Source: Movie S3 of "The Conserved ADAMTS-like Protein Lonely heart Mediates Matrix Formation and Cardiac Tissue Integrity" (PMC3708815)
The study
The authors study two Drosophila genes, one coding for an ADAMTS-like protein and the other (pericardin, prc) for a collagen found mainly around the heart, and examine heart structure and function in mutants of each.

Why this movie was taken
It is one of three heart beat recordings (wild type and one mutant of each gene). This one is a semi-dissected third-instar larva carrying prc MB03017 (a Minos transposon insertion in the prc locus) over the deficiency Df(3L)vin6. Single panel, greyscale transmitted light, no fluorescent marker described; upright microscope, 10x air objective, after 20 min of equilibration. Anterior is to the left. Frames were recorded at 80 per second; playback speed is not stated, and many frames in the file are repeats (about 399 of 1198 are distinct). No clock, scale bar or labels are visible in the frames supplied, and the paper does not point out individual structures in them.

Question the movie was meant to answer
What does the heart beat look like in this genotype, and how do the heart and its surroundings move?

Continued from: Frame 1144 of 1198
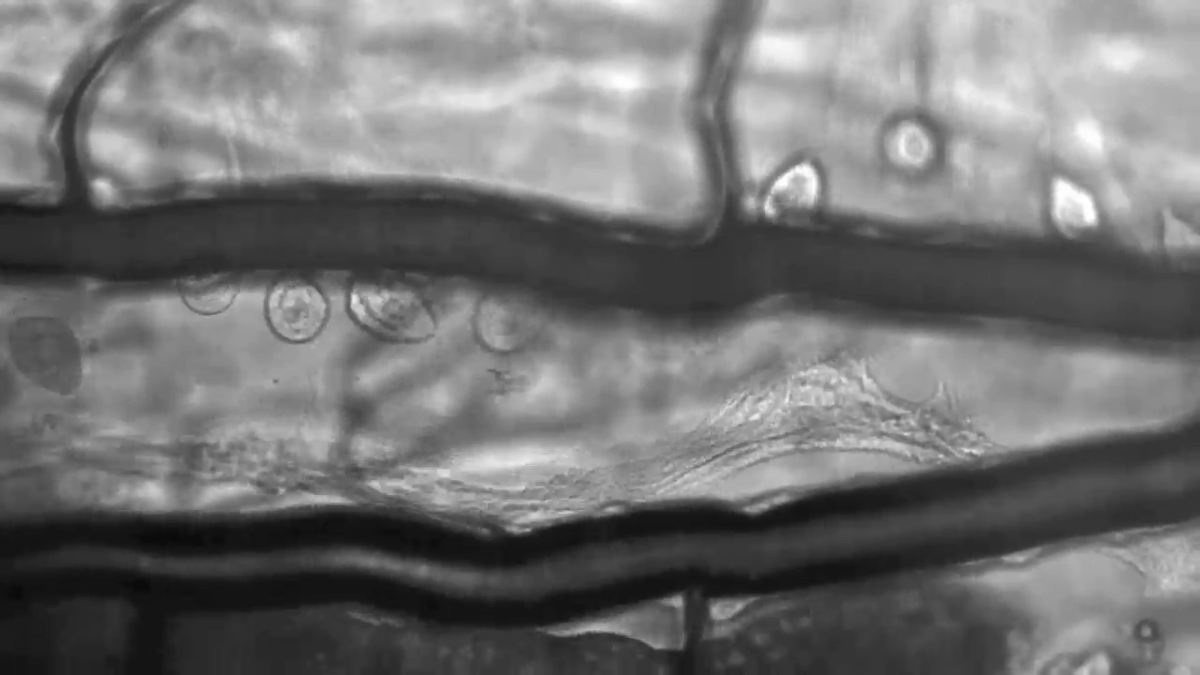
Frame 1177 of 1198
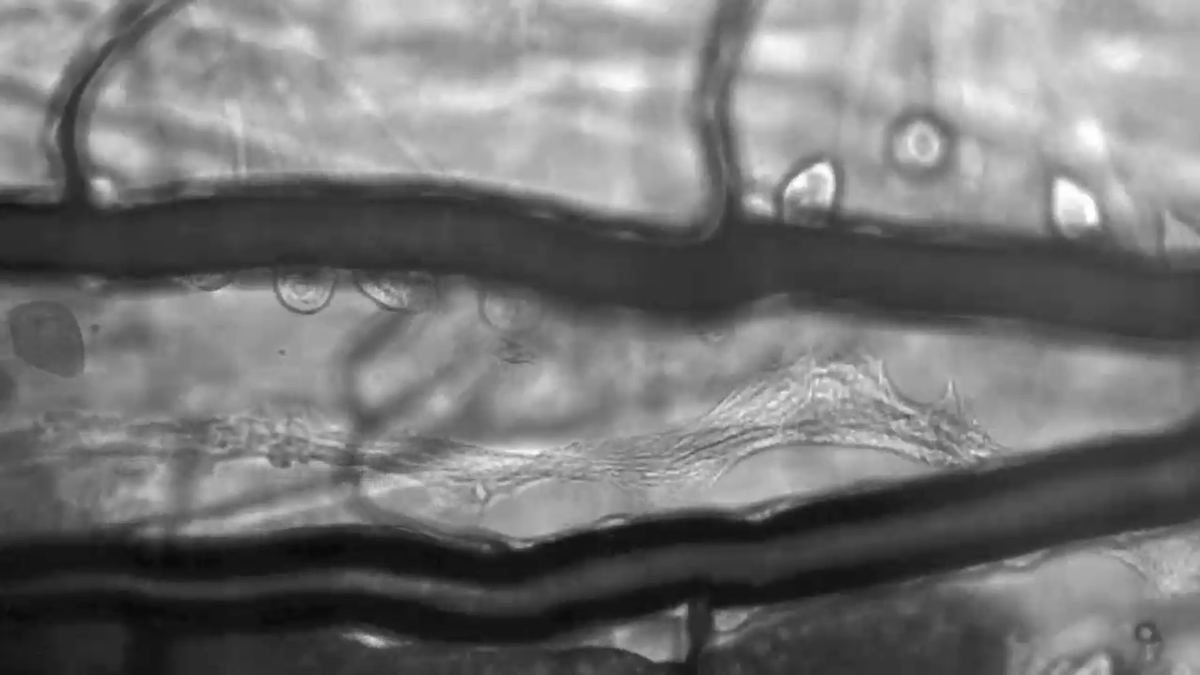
The heart's surroundings complete the largest slow stroke of the recording, hold it briefly, then recoil past the starting point of this interval. The far-trunk row and granule move forward and toward the near trunk, barely change through the plateau near frame 1157, then reverse along nearly the same oblique path, fastest midway through release and slower now. Forward and sideways loads rise and fall together, as one oblique pull would make them. No posterior jerk breaks in, so the heart has now missed two expected beats and a second pause is likely.

The most anterior cell beyond the far trunk moves further lengthwise than the granule, so the force is not centred on the cord. That, its slow course and its direction opposite to the beat all favour alary or body-wall muscle over the heart. More posterior outer cells follow less.

The cord flattens against the inward-bowed near trunk, then lifts off as its strands regroup, its posterior end fixed. That suggests resting, elastic tissue being deformed from outside, since no lumen opens or closes. Weak Pericardin-dependent bracing could permit the swing.

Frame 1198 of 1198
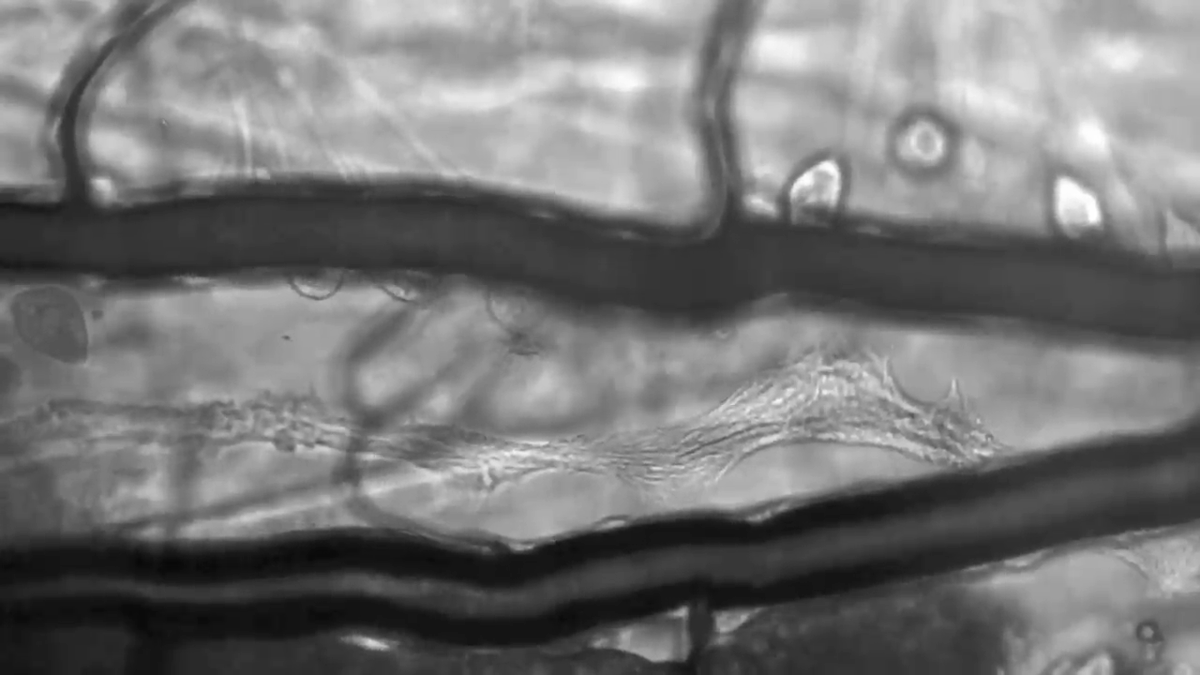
The heart's surroundings finish relaxing as the recoil slows smoothly toward rest, with no new stroke and no beat before the movie ends. The far-trunk row slips mostly back beneath its trunk, moving posteriorly about as much as sideways. The granule, large anterior cell and granular part of the cord swing away from the near trunk, with only a slight posterior shift. Most of this travel comes early, as expected when stretched, damped tissue unloads after its muscle relaxes.

Beyond the far trunk, the more anterior cell returns slightly and the posterior one less, while fine fibres, probably alary muscle or matrix, come back into focus, so release also includes some movement in depth. The cord's posterior sheet stays put.

Across the recording the cord shows two states: brief, regular posterior jerks in two bouts of five, probably beats of a collapsed heart, and long pauses in which slower strokes from elsewhere deform it. About 140 frames, some three cycles, have passed since the last beat. No lumen visibly opens or closes. Wild type beats without such a pause, but one larva cannot separate reduced Pericardin from dissection effects.

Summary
In a normal larva, cardiomyocytes narrow the heart tube, and recoil of the muscle and its elastic suspension reopens it; Pericardin is part of the matrix linking heart, pericardial cells and alary muscles. Here I never saw a two-walled tube open or close. Instead a fibrous cord, probably the collapsed heart, takes part in brief posterior jerks: tissue between the trunks shoots back by about three cell lengths, holds for a few frames and relaxes forward along a decaying course. Ten occur, in two bouts of five (peaks near frames 35, 79, 125, 169 and 219, then 873, 918, 961, 1012 and 1056), with 44 to 50 frames between beats. Between the bouts the beat is absent for about 650 frames, and none follows 1056. Slower, irregular forward and sideways strokes (near 287, 369, 545, 681, 771, 847 and, largest, 1157) continue during the pauses, so they probably come from alary, body-wall or gut muscle. Real time is uncertain: if the roughly 399 distinct frames are consecutive at 80 per second, the movie lasts about 5 s, a cycle about 0.2 s and the long pause about 2.7 s; if each file frame is 1/80 s, all are three times longer.

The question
The beat is visible as jerks, regular within a bout but arrested for more than half of the recording. Cells between the trunks move most, the outer anterior cell by about one cell width, the posterior outer cells little; the far trunk stays still and the near trunk bows slightly inward. The cord compacts and its posterior sheet shortens during each jerk, while its tip shifts little. Wild type differs: it beats 48 times in 999 file frames without a pause, as a narrowing of a straight tube flanked by its pericardial cells. The other mutant also jerks lengthwise, 39 times in 999 file frames. File frames may not be the same real duration in each movie, so beat rates should not be compared. Lumen diameter and pumping cannot be read here. Lumen collapse and detached pericardial cells are known in larvae homozygous for this prc insertion (PMC5936059), which fits the anatomy, but one larva cannot show that the pauses come from reduced Pericardin.

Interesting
1. The pericardial-like cells lie away from the cord, yet move with it (37, 169, 919), and the far-trunk row travels as a group in slow strokes (211, 553). Residual matrix may still link them after heart–nephrocyte adhesion fails. Coupling is fairly certain, its material is not. Stain Pericardin, other collagens and nephrocytes, then cut the links by laser during imaging.

2. The beat stops for about 650 frames and restarts at full size (219–873). Pacemaker or conduction failure seems likelier than weak muscle, but dissection may contribute. Record calcium along the heart in many mutant and wild-type larvae.

3. Fast posterior jerks and slow forward strokes separate clearly (1035–1057). The first is probably the heart and the second another muscle; neither source is proven. Image calcium in cardiac, alary and body-wall muscle together, and silence motor neurons.

